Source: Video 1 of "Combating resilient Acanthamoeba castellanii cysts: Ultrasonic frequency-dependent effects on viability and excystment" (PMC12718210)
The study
The authors expose cysts of the free-living amoeba Acanthamoeba castellanii (ATCC 30010) to low- or high-frequency ultrasound in water, then test their integrity and their behaviour in growth medium.

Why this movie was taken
The file has no descriptive caption. From its position it is probably the untreated control, but this is not certain; it could be one of the ultrasound-treated samples. Cysts were made by one month in encysting medium, then put in PYG growth medium in a chambered slide at room temperature. The paper describes mature cysts as having a double-layered envelope and immature or pseudocysts a single one. Single greyscale panel, apparently transmitted light; no fluorescent marker is described. 40x objective. For the untreated and low-frequency set the methods give about 1,800 images over 16 h, starting just after medium was added. The printed clock runs from 00:00 to 15:00 and is labelled "min", but is probably hours:minutes. No scale bar is visible.

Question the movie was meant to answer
What do the cysts do over time in growth medium, and do they change form, move or stay as they are?

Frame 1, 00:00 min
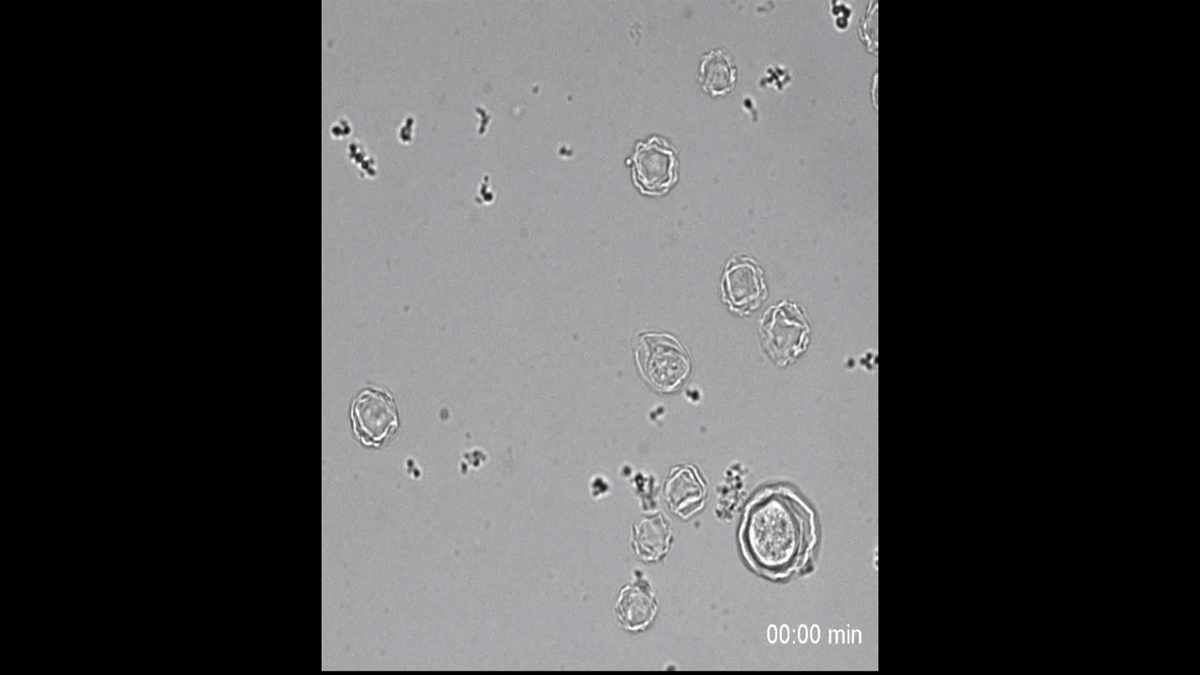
Each Acanthamoeba cyst is a dormant amoeba sealed inside its own wall. Other work describes a wrinkled, protein-rich ectocyst and a polygonal, cellulose-containing endocyst, which meet at ostioles plugged by opercula. Within this wall the cell has lost water, lowered its metabolism and stored reserves. When food returns, a viable cyst normally rehydrates, resumes contractile vacuole activity, begins to move inside the wall, and leaves through an ostiole as a crawling trophozoite, abandoning the empty shell. PYG medium supplies that nutrient cue here, so the movie tests which cysts can still answer it.

At the start every cell is encysted, and no trophozoite with pseudopodia is visible. Most cysts show the mature double envelope, a crumpled outer layer around an angular inner one, but their contents are pale and nearly featureless, so some may be dead or already empty; one frame cannot settle this. The much larger cyst holds a dense, granular, refractile cell body drawn back from its wall, the clearest sign of retained cytoplasm, and is probably the best candidate to excyst. Another, smoother-walled cyst holds a rounded, granule-bearing body toward one end, perhaps an immature cyst or a cell shrunken within its wall. The dark clusters between cysts are unidentified, possibly debris.

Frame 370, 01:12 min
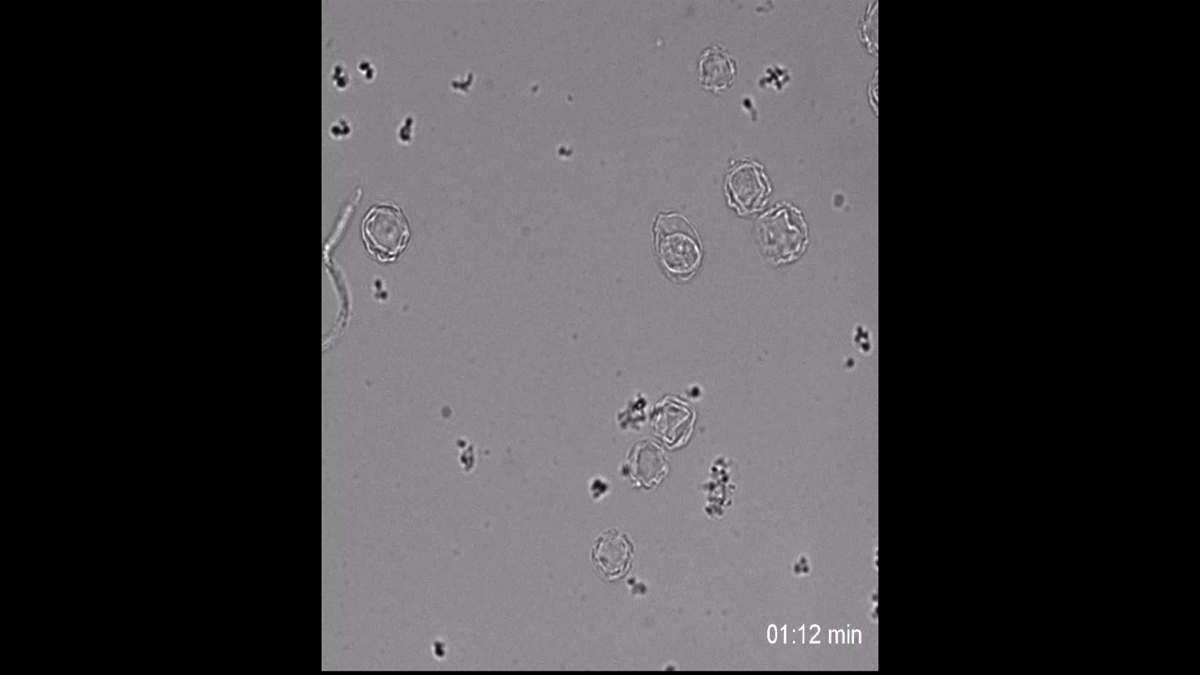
No cyst excysts during this interval: each one still in view keeps its wall, and no trophozoite emerges. If the clock reads hours:minutes, this fits other work in which excystment typically takes many hours to days. Early rehydration or metabolic reactivation could be under way without being visible here.

The movement is passive. Cysts shift and turn as intact bodies, mostly in the first 24 units of the clock's last two digits, then largely stay put, probably as they settle onto the glass. The large granular cyst leaves the field with its cell body still withdrawn inside its wall, so its fate, and that of another double-walled cyst that drifts out, is unknown.

The smoother-walled cyst now shows its granular body more clearly confined to one end, with a gap at the other. Turning or refocusing could explain this as well as retraction. The long filament carried past is unidentified, perhaps a fibre; its drifting gives no sign of amoeboid crawling.

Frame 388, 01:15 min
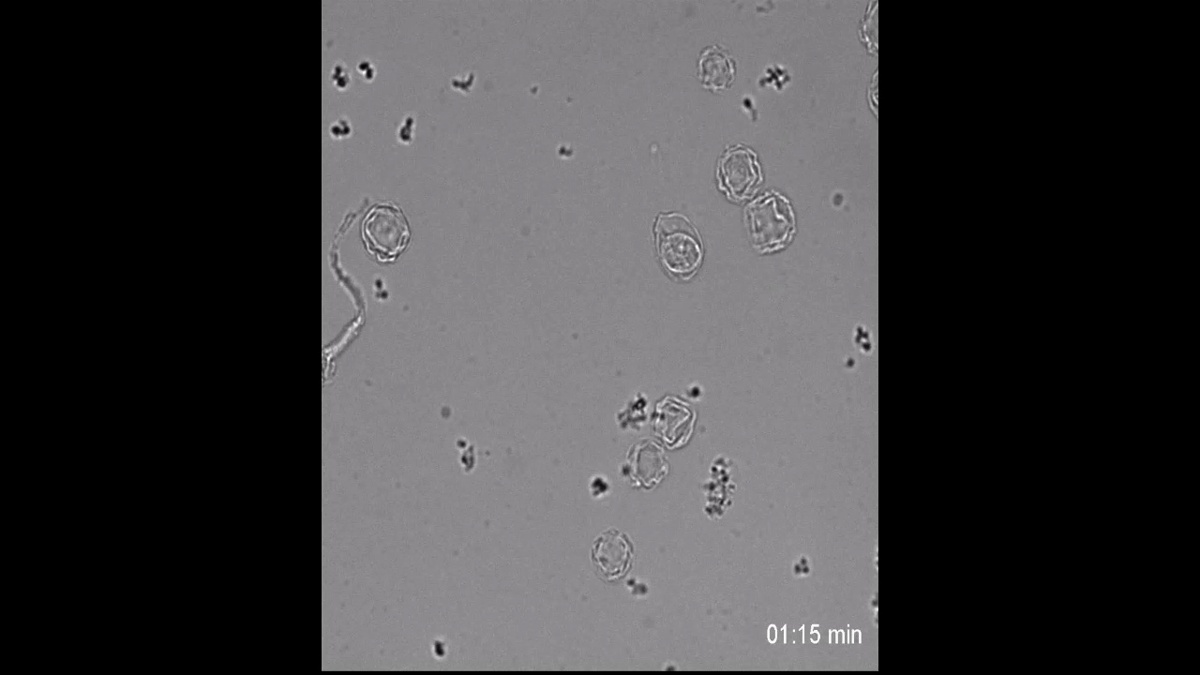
The cysts remain dormant in form. Every wall stays closed, no trophozoite emerges, and the granular body in the smoother-walled cyst keeps its position and outline. If the clock reads hours:minutes, only about three minutes have passed, so this says little about viability. The unchanged body and gap suggest that its end-on confinement is a stable arrangement rather than a passing contraction, though this does not show whether the cell is alive.

Two touching double-walled cysts shift a short way together, then stop, while neighbouring cysts hold their places. Each keeps its wall outline and inner folds, and neither extends a pseudopod, so they were probably nudged by fluid while loosely attached to the glass. Their continued contact hints that their outer walls stick together, but simple crowding could look the same.

The filament slides further into view and bends, showing alternating broad and narrow stretches like a twisted ribbon, which favours a drifting fibre over an amoeba.

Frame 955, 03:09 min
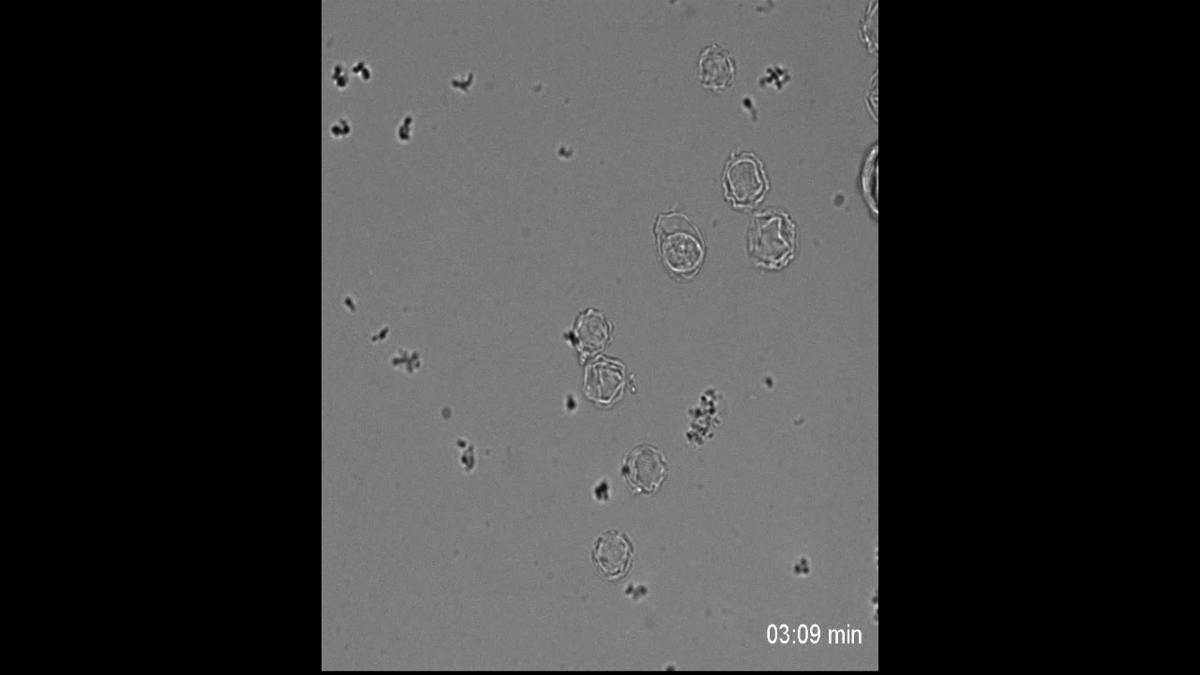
An active trophozoite crosses the whole field, towing cysts and collecting a new one; no cyst in view is seen to open. The granular, ragged-edged cell enters on the large cyst's side at 02:00, brings a double-walled cyst and dark particles with it, and leaves at the opposite side by 02:21. From 02:03 to 02:18 it covers about two cyst widths every three clock units, roughly 10 µm per minute if a cyst is 15 µm and the clock reads hours:minutes. It changes shape throughout, stretching a long arm by 02:06 and splitting into broad lobes by 02:12, with pale and dark inclusions inside. Settled debris away from its path holds still, so it crawls rather than drifts.

Its path explains the rearranged cysts. It touches the folded cyst and its neighbour at 02:06 to 02:09, drags both, and leaves the folded one, briefly lifted out of focus at 02:12, beside the cyst it had brought. At 02:15 it reaches the cyst nearest the filament's track and by 02:18 is carrying it away with the wall intact, probably stuck to its surface. Dark particles are taken up and dropped along the way.

If the clock is in hours, about two hours in medium is early for excystment: in other work, A. castellanii cysts in PYG showed minimal excystation even on day 2 (PMC12502773). This amoeba may therefore have come with the sample unencysted, or left an early-opening cyst out of view.

Part of a large thick-walled cyst shows at the field's edge from 02:03 to 02:15 and again at 03:09. The smoother-walled cyst keeps its confined granular body.

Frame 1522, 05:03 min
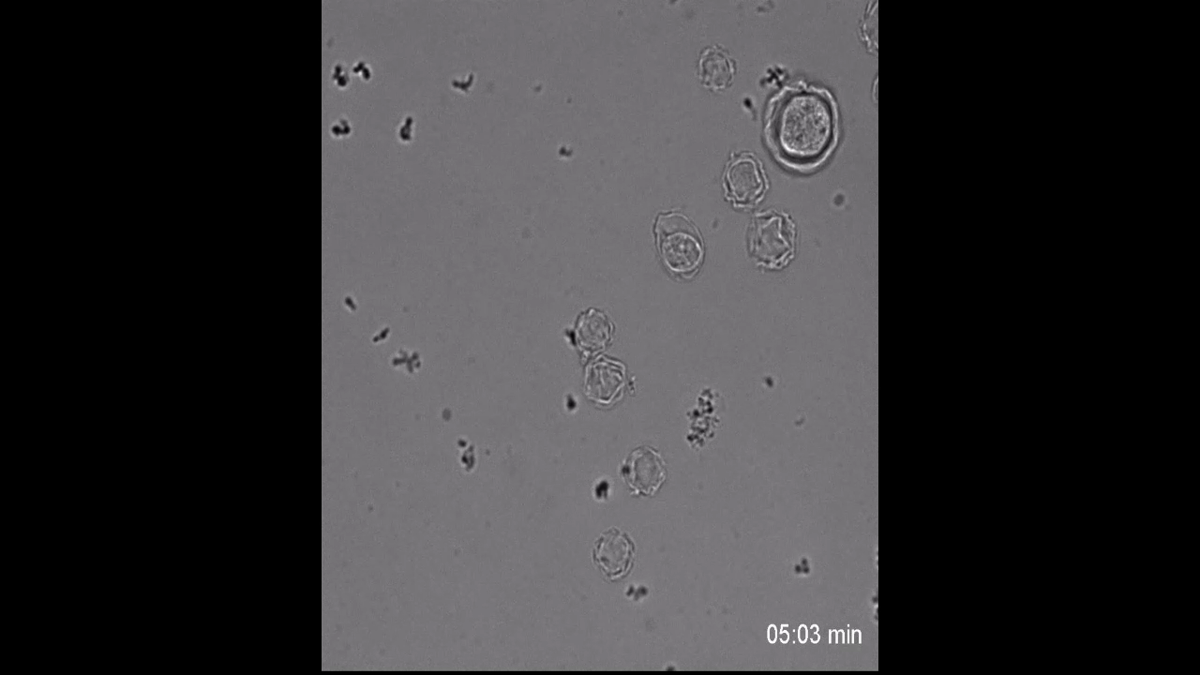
The large granular cyst is back, or one just like it, and still has not excysted. Its granular body stays rounded and set apart from the scalloped wall by a dark gap, and no opening or pseudopod appears. Its return extends the record of what is probably the best candidate for a living cell. The granule pattern and wall profile change as it moves, but turning could explain this, so they do not establish cytoplasmic streaming.

The cyst comes fully into view between 03:12 and 03:18, edges outward a little, moves inward to touch a small double-walled cyst at about 04:24, then backs away. The small cyst barely moves, so it probably grips the glass more firmly than the two walls grip each other. This to-and-fro path suggests a loosely attached cyst rocked by fluid. An amoeba pushing from inside, or another cell out of focus, cannot be excluded, but the trophozoite that crossed the field earlier does not reappear, so no visible cell tows it.

The smaller cysts and the smoother-walled cyst's confined body remain essentially unchanged.

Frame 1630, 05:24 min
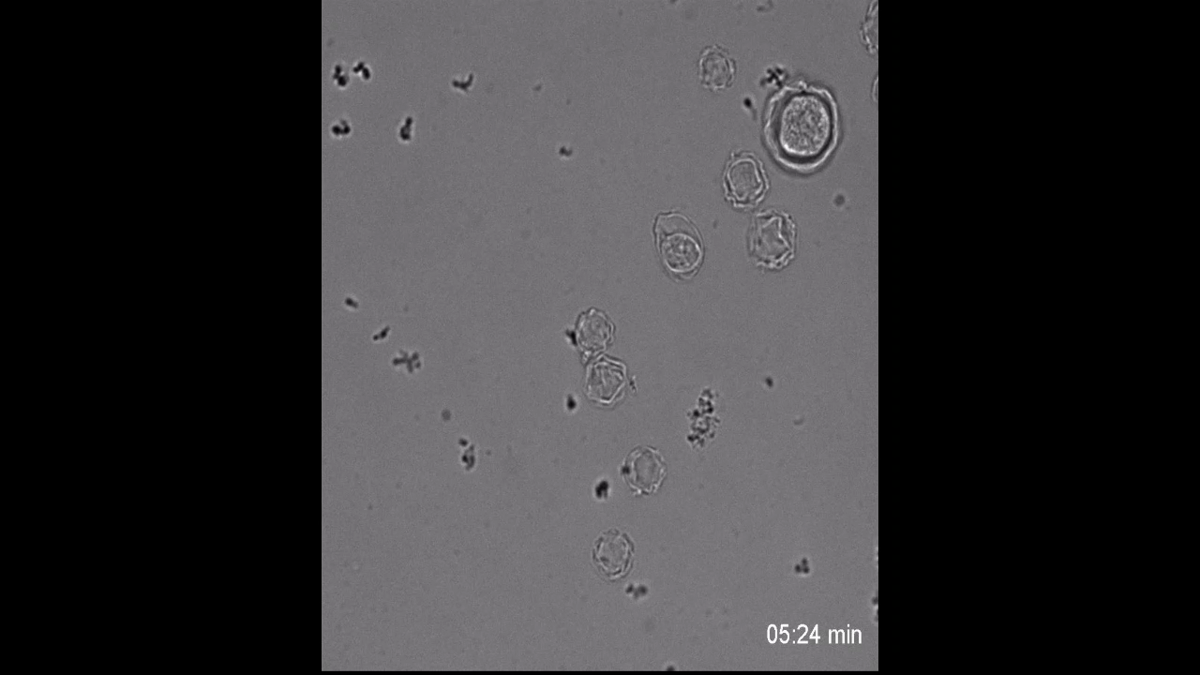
The large granular cyst remains closed, but its interior appears to be rearranging. Its light and dark granules form a different pattern from one moment to the next, while the scalloped wall, dark gap and rounded body outline hold still. Earlier I allowed that turning could explain such changes; with the wall now stationary, that explanation is weaker. The cytoplasm is probably fluid enough for granules to move. Active streaming in a living amoeba could do this, but so could Brownian jostling in a dead one, and slight focus drift could add to it. There is no clear contractile vacuole cycle or pressing against the wall to show preparation for exit.

The smoother-walled cyst makes a useful contrast: its granules keep nearly the same arrangement, suggesting stiffer or less active contents. The small double-walled cysts keep their folds, walls and positions, so no cyst excysts in this interval and all in view appear settled on the glass.

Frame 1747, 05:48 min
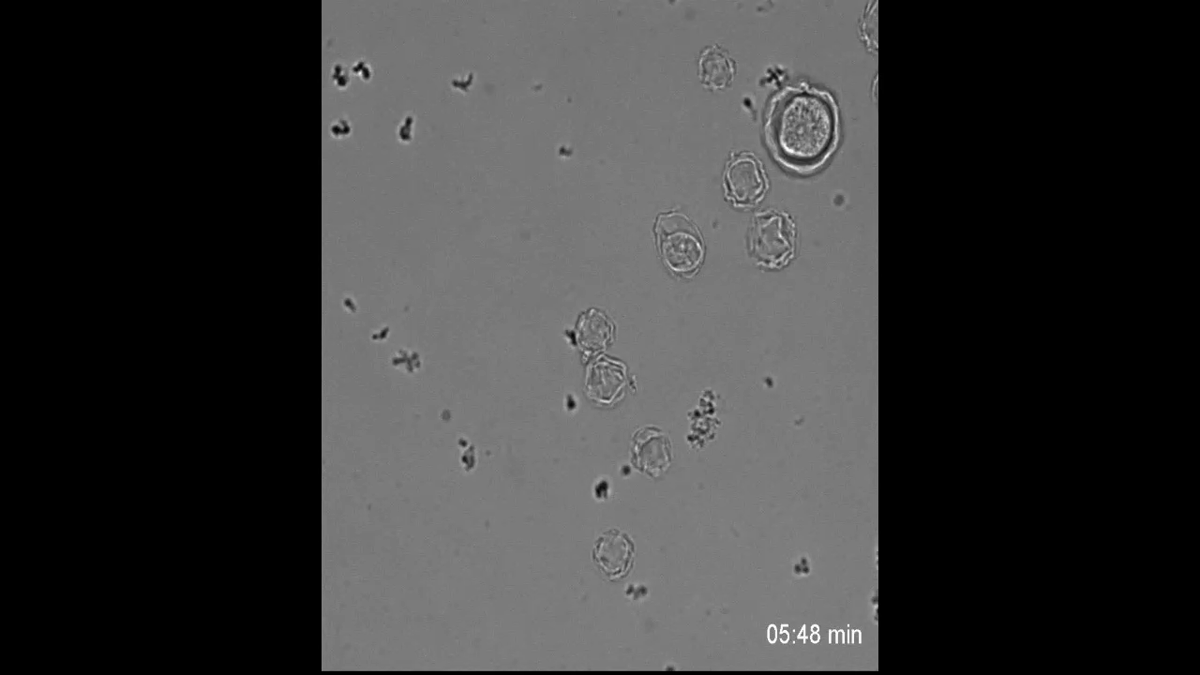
No cyst excysts, but one small double-walled cyst comes loose from its resting place. It holds still until about 05:36, then shifts and turns through 05:48, moving roughly half its own width toward the granular debris cluster. The dark particle that lay against its wall stays behind, as do the neighbouring cysts and particles, so bulk flow is unlikely. The cyst moves as a closed body, and the changed pattern of its inner folds, now showing a cap-like arc at one end, fits rolling to a new viewing angle better than wall opening. It was probably weakly attached and nudged by a local disturbance; nothing shows an amoeba driving the movement from inside.

The large granular cyst keeps reshuffling its granules behind a stationary wall and steady body outline. That persistence supports a fluid cytoplasm, but with no consistent flow direction, swelling or vacuole cycle visible, it still does not separate living streaming from passive jostling.

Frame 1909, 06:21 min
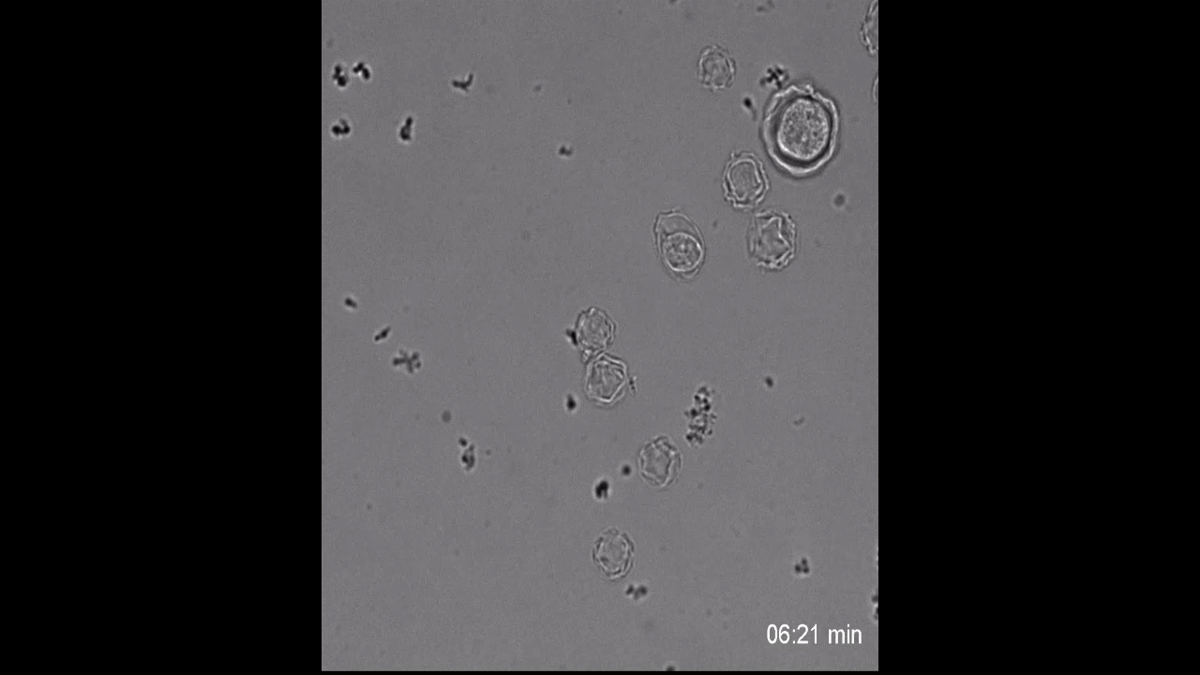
No cyst excysts over this interval, and the small cyst that came loose stays mobile without changing form. It shifts toward the debris cluster by 05:54, edges partly back by about 06:09, then moves away again and ends only a fraction of its width from where it started. As it moves, the cap-like arc inside it gives way to angular folds, which supports rolling over wall opening. A wandering path with no lasting direction suggests a sealed cyst resting unattached on the glass, jostled by thermal motion and faint currents. This may explain the movement better than the single local nudge I proposed. Its neighbours hold still, probably because they adhere.

The large granular cyst keeps reshuffling its granules inside an unchanged body outline and a fixed dark gap. If the clock reads hours:minutes, the cell has spent over six hours in medium without visibly refilling its wall, so this fluid interior still does not show progress toward excystment. The smoother-walled cyst is essentially unchanged.

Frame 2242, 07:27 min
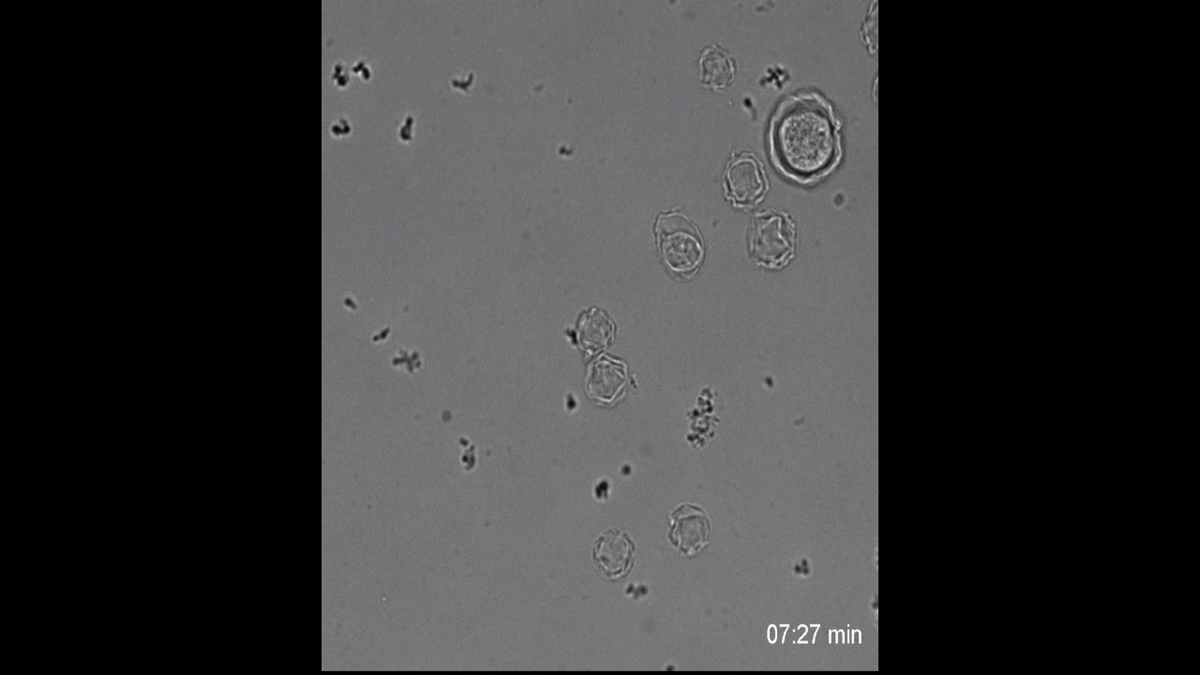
The cysts still do not excyst, but the large granular one turns as a closed body. A small projection on its wall sweeps about a sixth of a turn, mostly by 06:54 to 07:06, while the cyst shifts slightly; then both stop. The attached wall landmark marks this as whole-cyst rotation, probably on a weak attachment to the glass, rather than an opening in the wall. The dark gap around the body looks broader on one side afterward, which a new viewing angle could explain. From 07:06 to 07:27 the wall holds still, yet granules keep changing pattern, so turning alone does not account for that motion; whether it reflects living streaming or passive jostling remains open.

The loose small cyst moves more than a cyst width away from the debris cluster, in steps separated by pauses, its internal folds changing as it rolls. This corrects my view that its wandering lacked lasting direction: a weak local current with intermittent sticking now seems more likely. Its neighbours, including the smoother-walled cyst, remain unchanged.

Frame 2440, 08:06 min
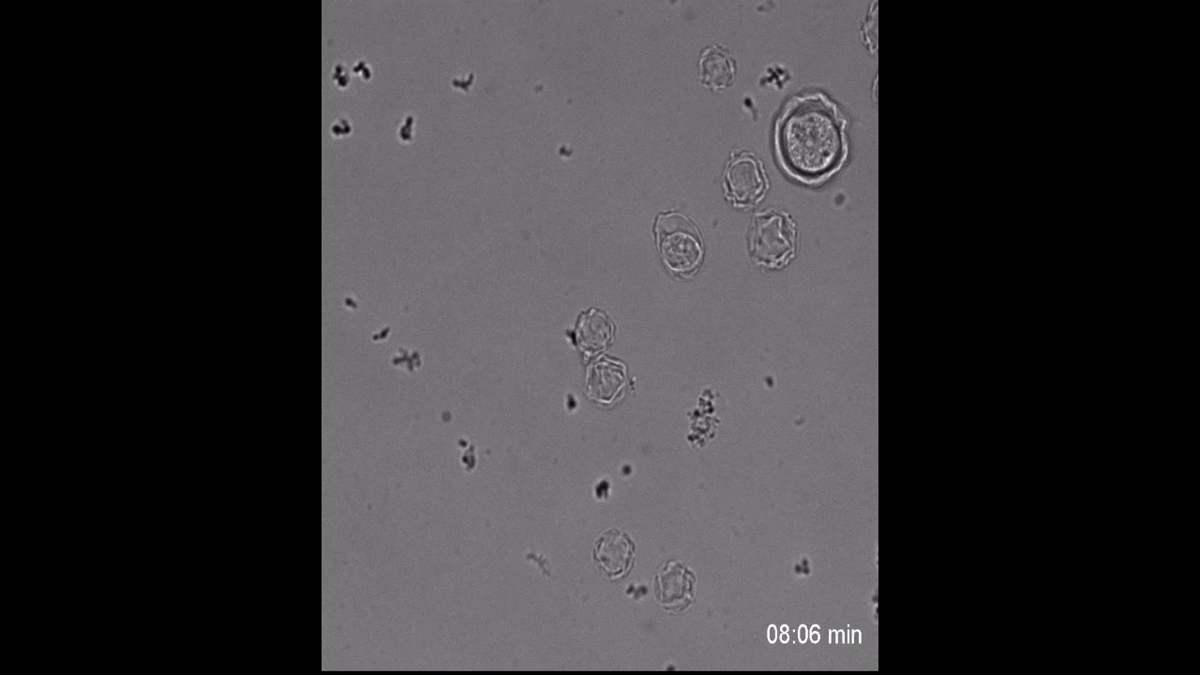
No cyst excysts in this interval. After eight clock units in nutrient medium, the walls in view remain closed and no trophozoite emerges.

The loose small cyst continues away from the debris cluster. It lingers and edges back and forth until about 07:54, then travels more than its own width by 08:06, passing its stationary neighbour. This stop-and-go path supports weak, intermittent sticking to the glass. A rounded bump at one end around 07:33 to 07:39 gives way to an angular double outline, so it was probably a wall fold seen as the cyst rolled, not an emerging amoeba. A small granular body appears nearby by 07:45 and soon comes to rest, probably settling debris.

The large granular cyst shifts only slightly. Its granules still rearrange inside a rounded body that has not expanded to fill the wall. The smoother-walled cyst keeps its confined contents, so neither shows visible progress toward excystment.

